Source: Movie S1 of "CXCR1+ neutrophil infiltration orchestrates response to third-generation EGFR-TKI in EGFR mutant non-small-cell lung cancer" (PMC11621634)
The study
The authors analyse patient tumour samples, co-cultures and mouse xenografts to ask whether neutrophils carrying the receptor CXCR1 affect the response to third-generation EGFR inhibitors such as osimertinib.

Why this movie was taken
To watch neutrophils inside living tumours under different treatments. Nude mice carried subcutaneous tumours of H1975_OR, an osimertinib-resistant human lung cancer line. Four labelled panels: H1975_OR without drug (top left), + osimertinib (top right), + reparixin, a CXCR1/CXCR2 blocker (bottom left), and both drugs (bottom right). Injected labels: WGA (blue; a lectin, its target here is not stated), anti-CXCR1 antibody (green) and anti-Ly6G antibody (magenta, neutrophils); overlapping colours can look whitish. Each panel is a boxed view of a randomly selected tumour region, imaged with the DAOSLIMIT microscope. Imaging sessions lasted about an hour or more, but the frame interval, the time span of this clip and the scale are not given.

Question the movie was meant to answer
How do the number, labelling and movement of neutrophils in the tumour compare between the four treatments?

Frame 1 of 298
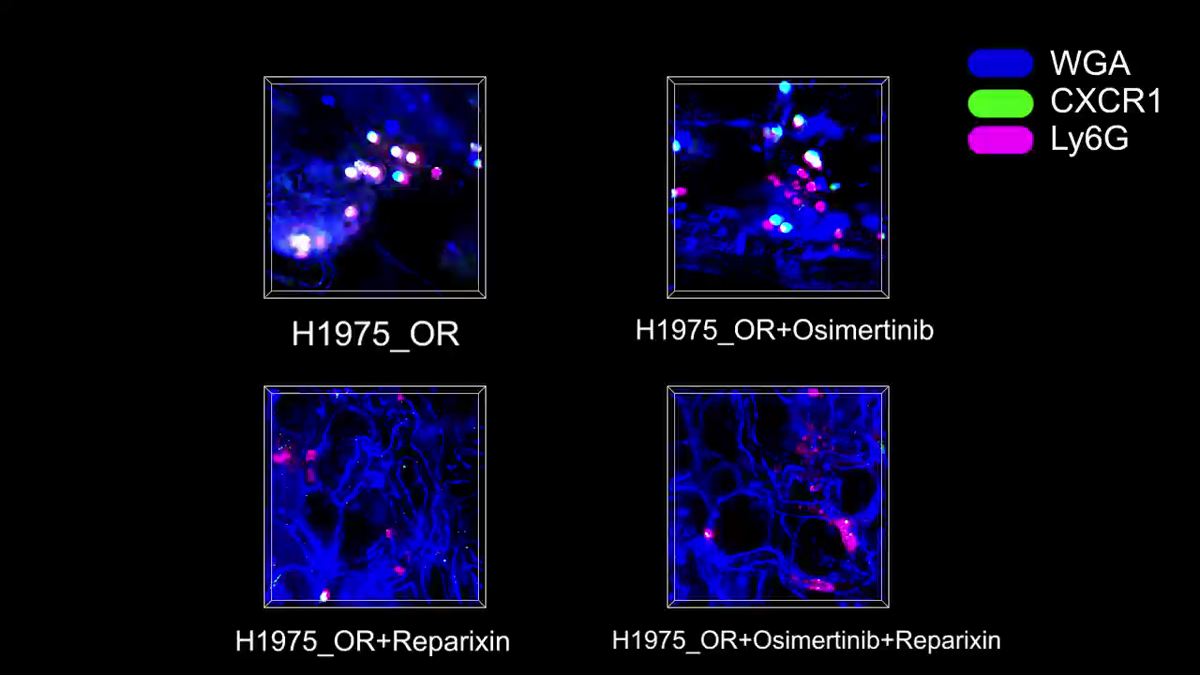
Neutrophils occupy living xenografts of an osimertinib-resistant human lung cancer in nude mice, which lack T cells, so innate cells dominate the immune response. Neutrophils generally leave blood by adhering to endothelium, crossing it and crawling up chemokine gradients. CXCR1 and CXCR2 sense ligands such as CXCL8, which tumour cells often secrete, and reparixin blocks their signalling allosterically (PMC9358031). The experiment asks whether that block, with or without osimertinib, changes how many neutrophils occupy the tumour, which carry CXCR1, and how they move.

Already the untreated tumour holds a loose cluster of compact, rounded cells, most with overlapping Ly6G and CXCR1 signal. The osimertinib tumour holds a mixed group: Ly6G-positive cells with little CXCR1 lie beside strongly CXCR1-labelled cells, some showing little Ly6G and so less certainly neutrophils. With reparixin, Ly6G-positive cells are sparse and mostly lack CXCR1 signal. With both drugs, Ly6G forms elongated patches beside WGA-lined structures, perhaps neutrophils held in or along vessels.

WGA binds surface sugars, including endothelial glycocalyx; the branching lines around rounded dark spaces in both reparixin tumours are probably vessels, possibly around fat cells. These fields therefore may sample different tissue, and weak CXCR1 signal could reflect fewer positive cells, receptor loss or poor antibody access. Movement cannot be judged yet.

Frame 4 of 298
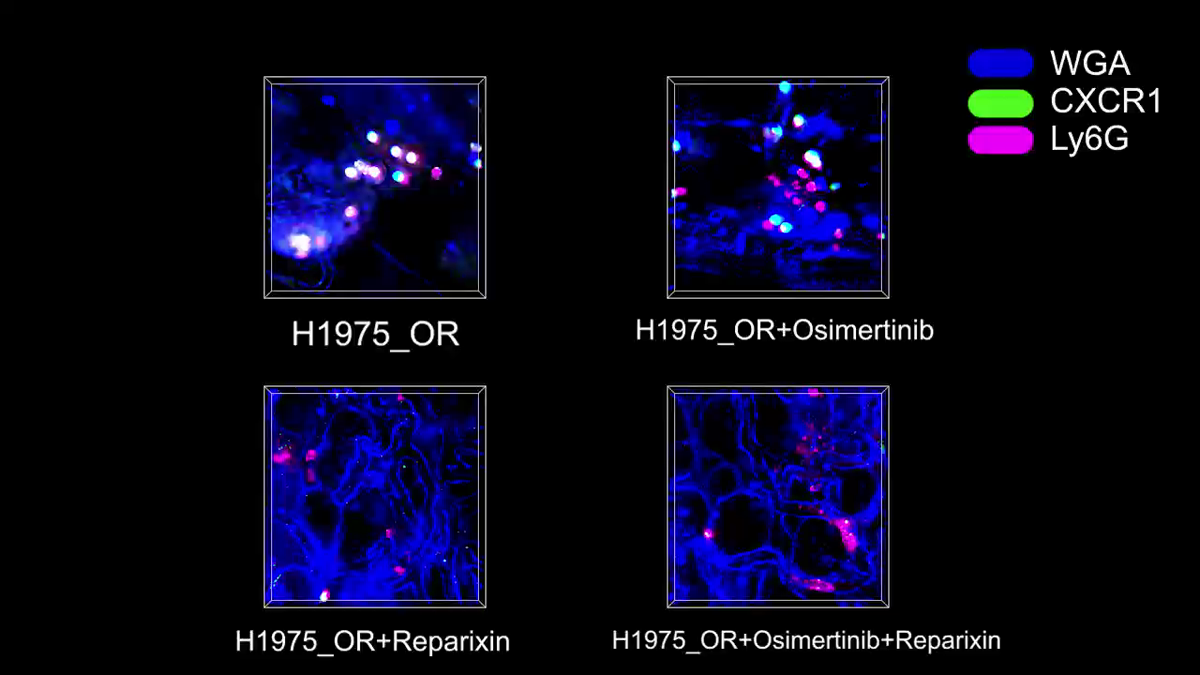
Neutrophils in all four tumours keep the same places, neighbours and outlines: the CXCR1- and Ly6G-labelled cluster in the untreated tumour, the mixed group under osimertinib, the sparse Ly6G-positive cells under reparixin and the elongated Ly6G patches under both drugs. Even fine WGA texture, which should flicker in living, perfused tissue, is unchanged, so these frames most likely repeat one recorded time point.

In other tissues neutrophils crawl at roughly several micrometres per minute (8.8 micrometres per minute in one young mouse tumour, PMC6603174), while cells carried in blood move far faster. With a repeated image, neither kind of movement could show, so this stillness is no evidence that the cells are adherent. It is shared by treated and untreated tumours and says nothing yet about CXCR1/CXCR2 blockade, receptor loss or recruitment.

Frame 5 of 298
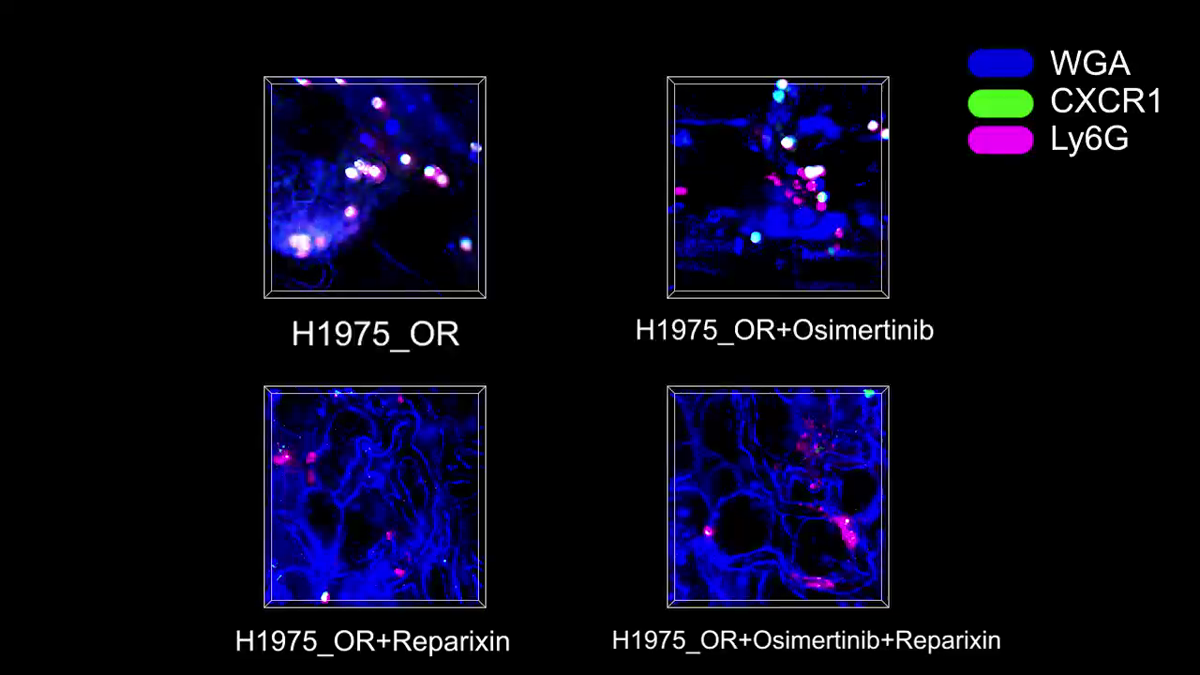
Two neutrophil behaviours now separate in the tumours without reparixin: some cells stay lodged while others move or are exchanged within one step. In the untreated tumour, the tight CXCR1/Ly6G-positive cluster holds its place, but several neighbouring double-positive cells vanish and others appear nearby and at the field edges. Under osimertinib, most CXCR1-low, Ly6G-positive cells stay put while strongly CXCR1-labelled cells turn over around them. These jumps exceed a cell diameter, so individuals cannot be matched; the cells may be crawling quickly or passing through in blood.

With reparixin, the Ly6G-positive cells barely shift. With both drugs the elongated patches persist, although one Ly6G-positive cell at the edge disappears and a CXCR1-positive, Ly6G-poor object appears in a corner. Less exchange could reflect weaker chemokine-driven motility, but fewer CXCR1-labelled cells or different vessels could explain it too.

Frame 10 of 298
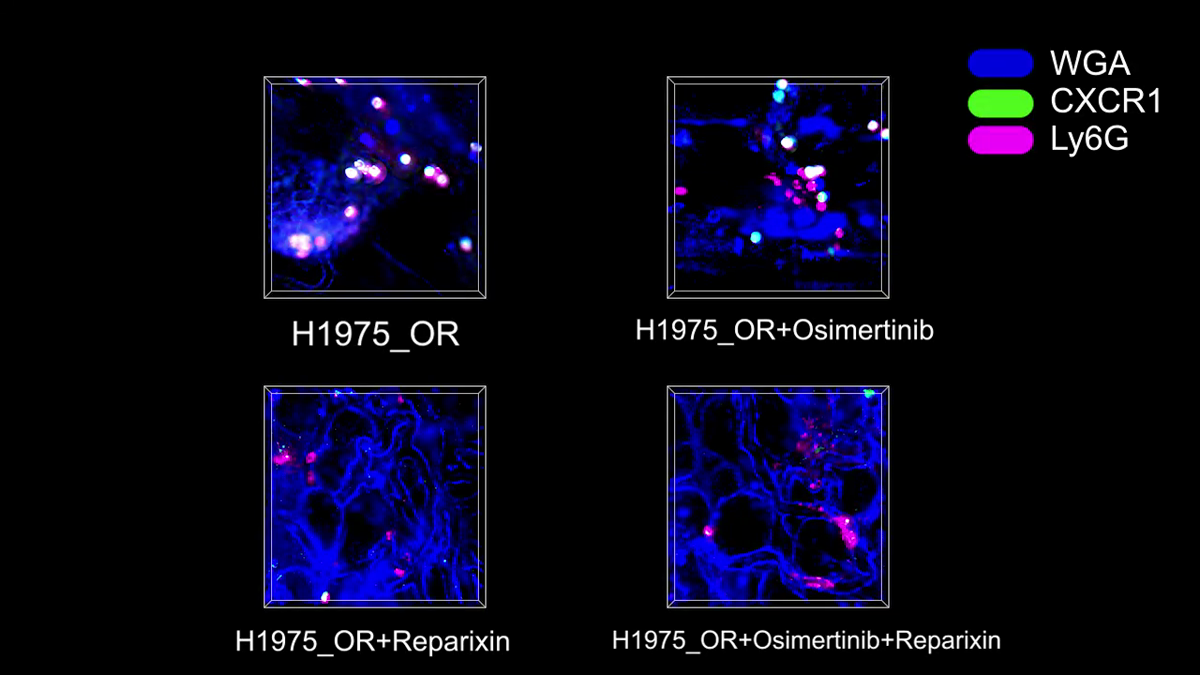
Neutrophils in all four tumours keep their positions, neighbours and labelling over this interval. The double-positive cells that had just appeared around the untreated cluster stay put, as do the strongly CXCR1-labelled cells beside the CXCR1-low, Ly6G-positive group under osimertinib. The sparse cells under reparixin and the elongated Ly6G patches under both drugs also hold.

A population that exchanged abruptly and then froze in every animal at once is hard to explain biologically, so the clip probably holds each recorded time point for several frames. This stillness is therefore weak evidence for adhesion or for arrest by reparixin. It also weakens my earlier suggestion of fast crawling or passage in blood: the exchange at frame 5 may span a long real interval, in which ordinary crawling of a few micrometres per minute could carry cells more than a diameter. The difference in exchange between tumours with and without reparixin still rests on that single transition.

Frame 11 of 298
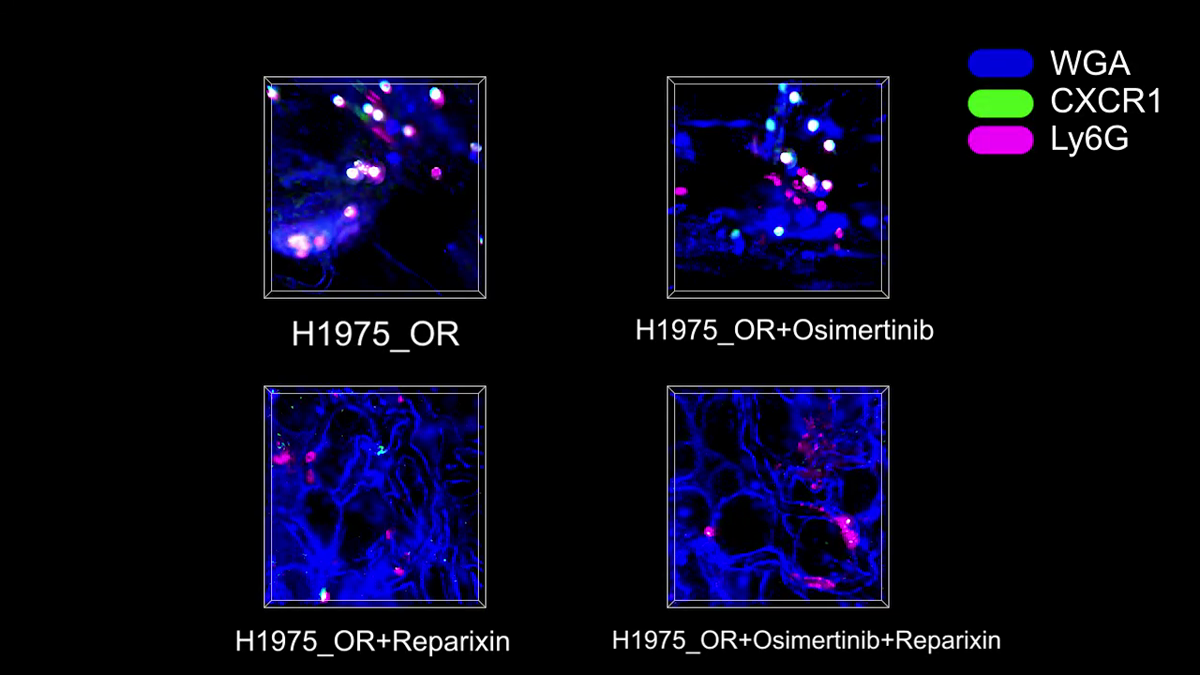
Two neutrophil populations persist in the tumours without reparixin: a lodged one and one that keeps being replaced. In the untreated tumour the central and lower CXCR1/Ly6G-positive clusters hold, while the double-positive cells beside them disappear and others appear in the upper tissue. A Ly6G-positive, CXCR1-poor cell at the rim of the dark space comes back into view now that the double-positive pair lying over it has left; it was already there at frame 1, so it is a lodged cell rather than a new arrival. Under osimertinib the Ly6G-positive, CXCR1-low group again stays as strongly CXCR1-labelled cells turn over.

Near the new cells in the untreated tumour, Ly6G and CXCR1 form separate, roughly parallel streaks. Fast cells smeared during channel-by-channel capture could produce these, so I discounted passage in blood too readily at frame 10; elongated crawling cells remain possible.

Most Ly6G-positive cells in both reparixin tumours stay put. With reparixin alone a twisted CXCR1-positive, Ly6G-poor object appears; with both drugs the corner CXCR1 object leaves. This second transition repeats the lower exchange, but vessel flow or the region chosen could explain it as well as CXCR1/CXCR2 blockade.

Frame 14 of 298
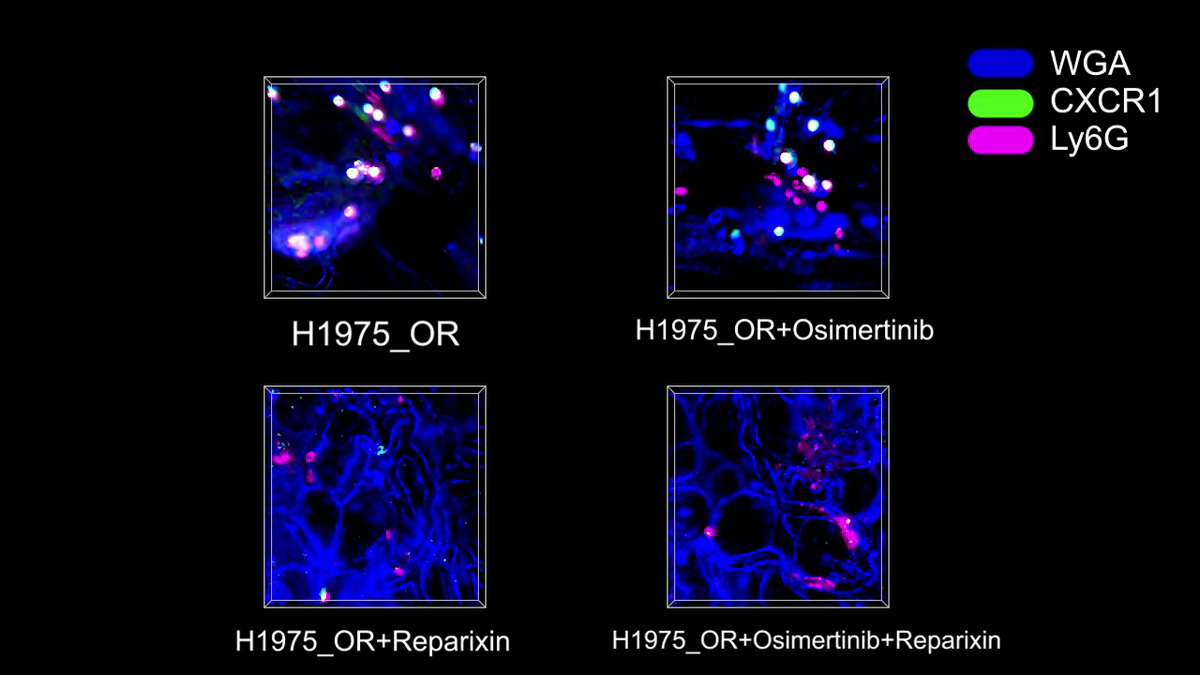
Neutrophils in all four tumours show no visible movement, arrival or loss here. The double-positive cells in the untreated tumour, the mixed CXCR1-high and Ly6G-positive, CXCR1-low group under osimertinib, and the mostly Ly6G-positive, CXCR1-poor cells in both reparixin tumours all keep their places and labelling.

Even the parallel Ly6G and CXCR1 streaks in the untreated tumour persist unchanged. If they are fast cells smeared during capture, they could not stay fixed in real time. Together with exchanges only at frames 5 and 11, six frames apart, this supports the idea that each recorded time point is held for about six frames. The stillness therefore says nothing about adhesion or about arrest by CXCR1/CXCR2 blockade, and the lower exchange with reparixin still rests on two transitions.

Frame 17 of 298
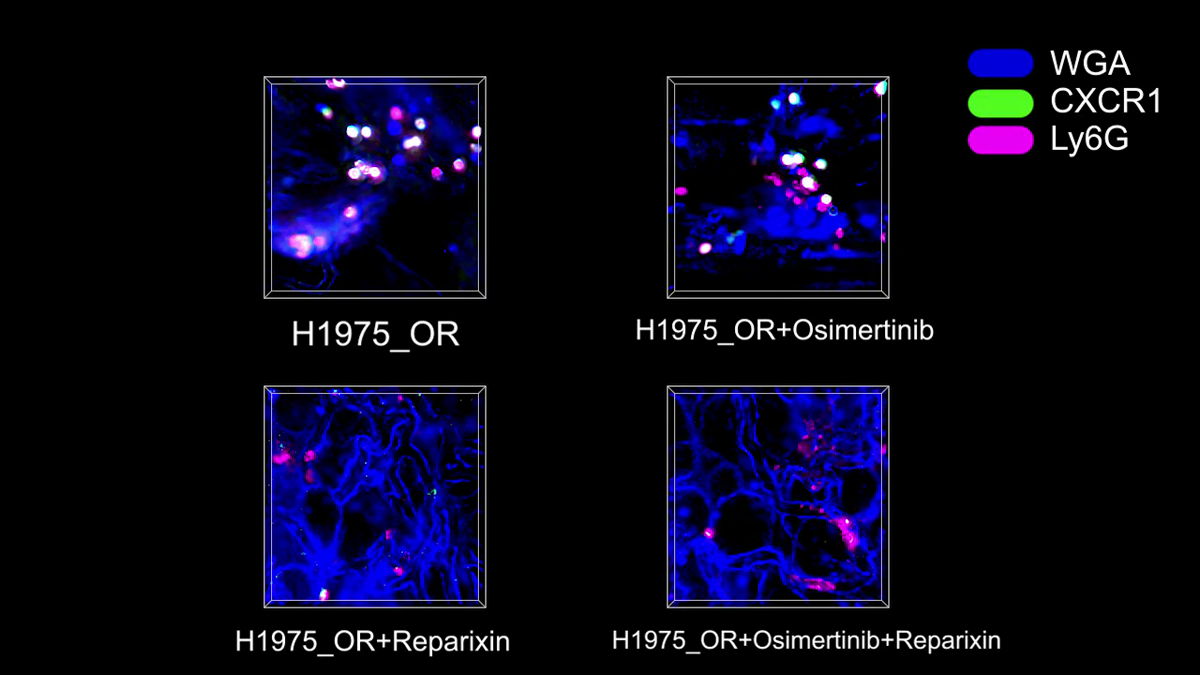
Neutrophil exchange continues in the tumours without reparixin, around cells that stay lodged. In the untreated tumour the central and lower double-positive clusters hold. The Ly6G and CXCR1 streaks vanish within one step and rounded cells, mostly double-positive, appear beside and above the central cluster, so the streaks were transient. Under osimertinib much of the Ly6G-positive, CXCR1-low group stays while several strongly CXCR1-labelled cells are replaced, although one double-positive cell against the group keeps its place. WGA-positive blobs and streaks change there too, which probably reflects labelled material or cells moving through vessels, though a tissue shift could contribute.

With reparixin the twisted CXCR1 object is gone and a small CXCR1 spot lies elsewhere, while the Ly6G-positive cells hold. With both drugs the elongated patches persist and a Ly6G-positive object appears at the edge. Exchange again looks lower with reparixin.

The untreated tumour changed two frames before the others, so time points are not always held for six frames. Each tumour has nevertheless changed the same number of times, so this offset does not explain the difference in exchange per step.

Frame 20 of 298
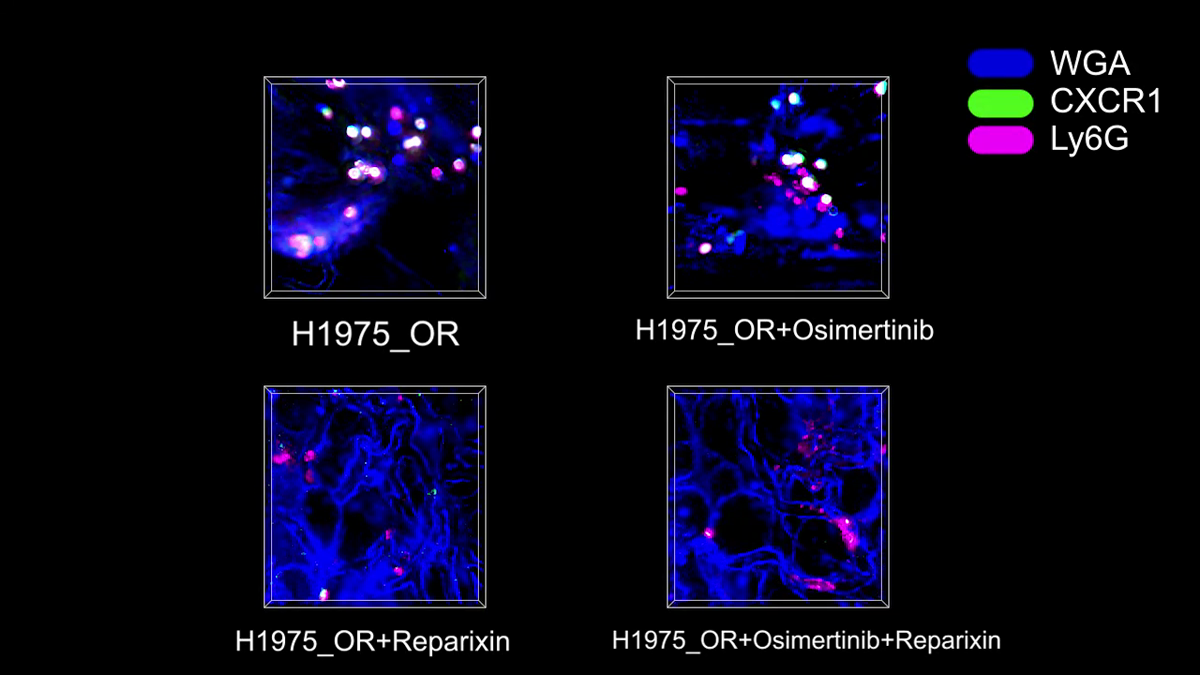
Neutrophils in all four tumours show no visible movement, arrival or loss over this interval. The rounded, mostly double-positive cells that replaced the streaks in the untreated tumour stay beside the central cluster, and the strongly CXCR1-labelled cells under osimertinib keep their places next to the Ly6G-positive, CXCR1-low group. Because even the recently exchanged cells are fixed, this again fits a held time point better than simultaneous arrest, and it does not test CXCR1/CXCR2 blockade.

The labelling is still informative. With reparixin, one Ly6G-positive cell near the tissue edge has a whitish core, and parts of the Ly6G patches under both drugs do too, which suggests overlapping CXCR1 signal. The anti-CXCR1 antibody therefore probably reaches some neutrophils in these tumours, making a complete failure of access less likely. Fewer CXCR1-positive cells, lower surface receptor and uneven antibody delivery all remain possible.

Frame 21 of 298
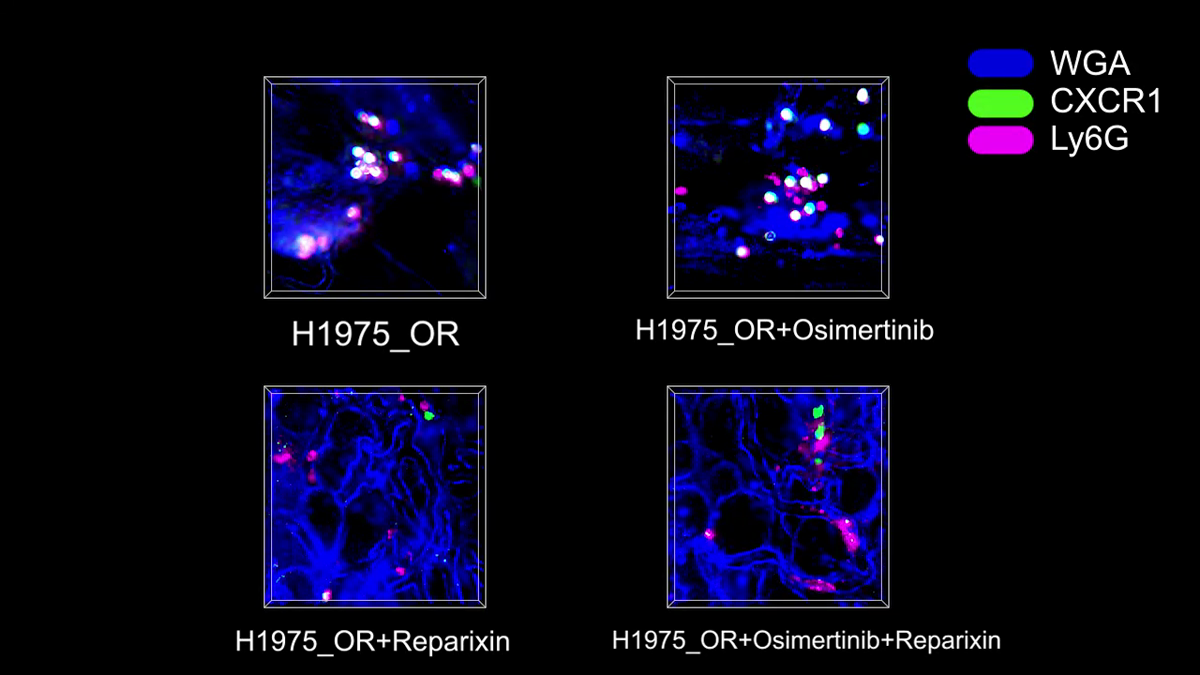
Neutrophil exchange resumes in all four tumours, including those given reparixin. In the untreated tumour the central and lower double-positive clusters hold while the scattered cells above are replaced. Two strongly double-positive cells now touch the central cluster, and a short row of Ly6G-positive cells, some with CXCR1, lies to one side. That row could be neutrophils lined up in a vessel, or one moving cell caught repeatedly, and it includes the CXCR1-poor rim cell that was already there. Under osimertinib the Ly6G-positive, CXCR1-low group stays while bright cells around it rearrange. One strongly double-positive cell against the group has kept its place since frame 11, so CXCR1-high cells can also be held there for a while.

With reparixin, a CXCR1-positive object appears right beside a new Ly6G-positive one. With both drugs, several CXCR1 objects line up along a brightened Ly6G patch, while WGA-lined structures hold, arguing against tissue shift. These may be separate cells, or neutrophils that moved between channel captures, so my earlier "Ly6G-poor" objects could include displaced double-positive cells. The arrivals show that blockade has not abolished traffic; they weaken the apparent exchange difference without removing it.

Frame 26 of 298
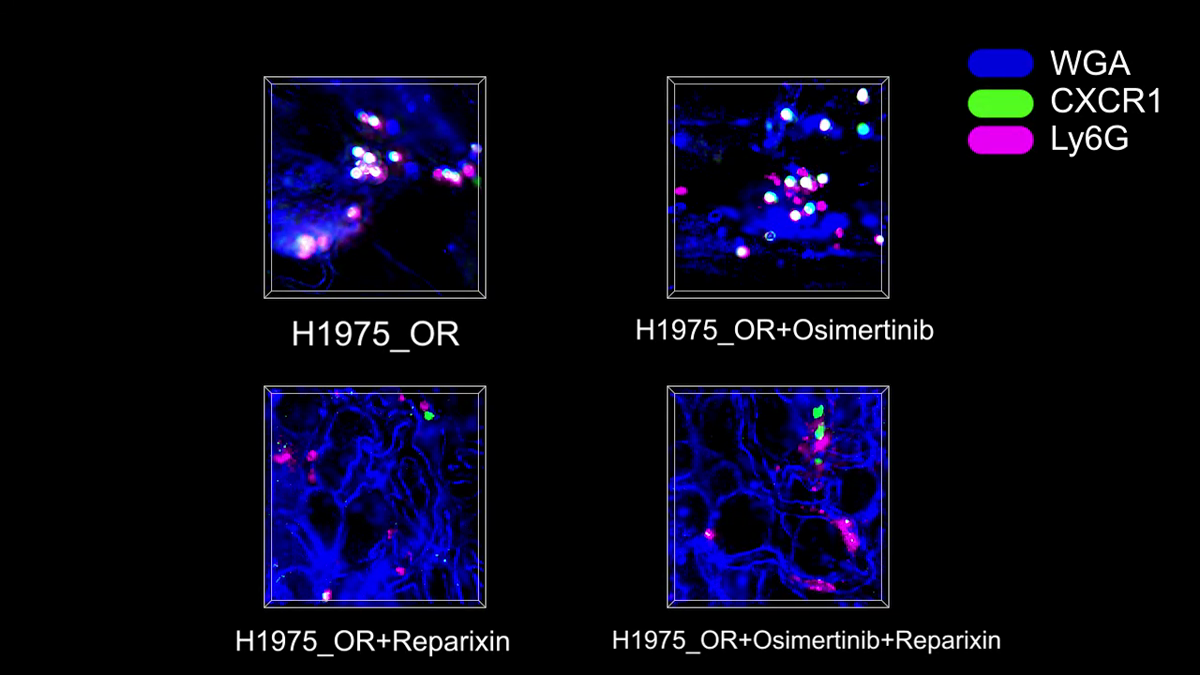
Neutrophils in all four tumours show no visible movement, arrival or loss over this interval. Even the newest arrivals stay fixed: the row of Ly6G-positive cells in the untreated tumour, the adjoining CXCR1 and Ly6G objects under reparixin, and the CXCR1 objects along the Ly6G patch under both drugs. This again fits a held time point, so it gives no evidence for adhesion or for arrest by CXCR1/CXCR2 blockade.

The unchanged labelling does narrow one reading. Under reparixin, the Ly6G-positive cell near the tissue edge still has overlapping CXCR1 signal at its core, while the CXCR1 object elsewhere lies beside its Ly6G-positive neighbour. A uniform misalignment of the two channels would have separated both, so the adjoining pair is probably either two different cells or one neutrophil that moved between channel captures. This held view cannot decide between them.

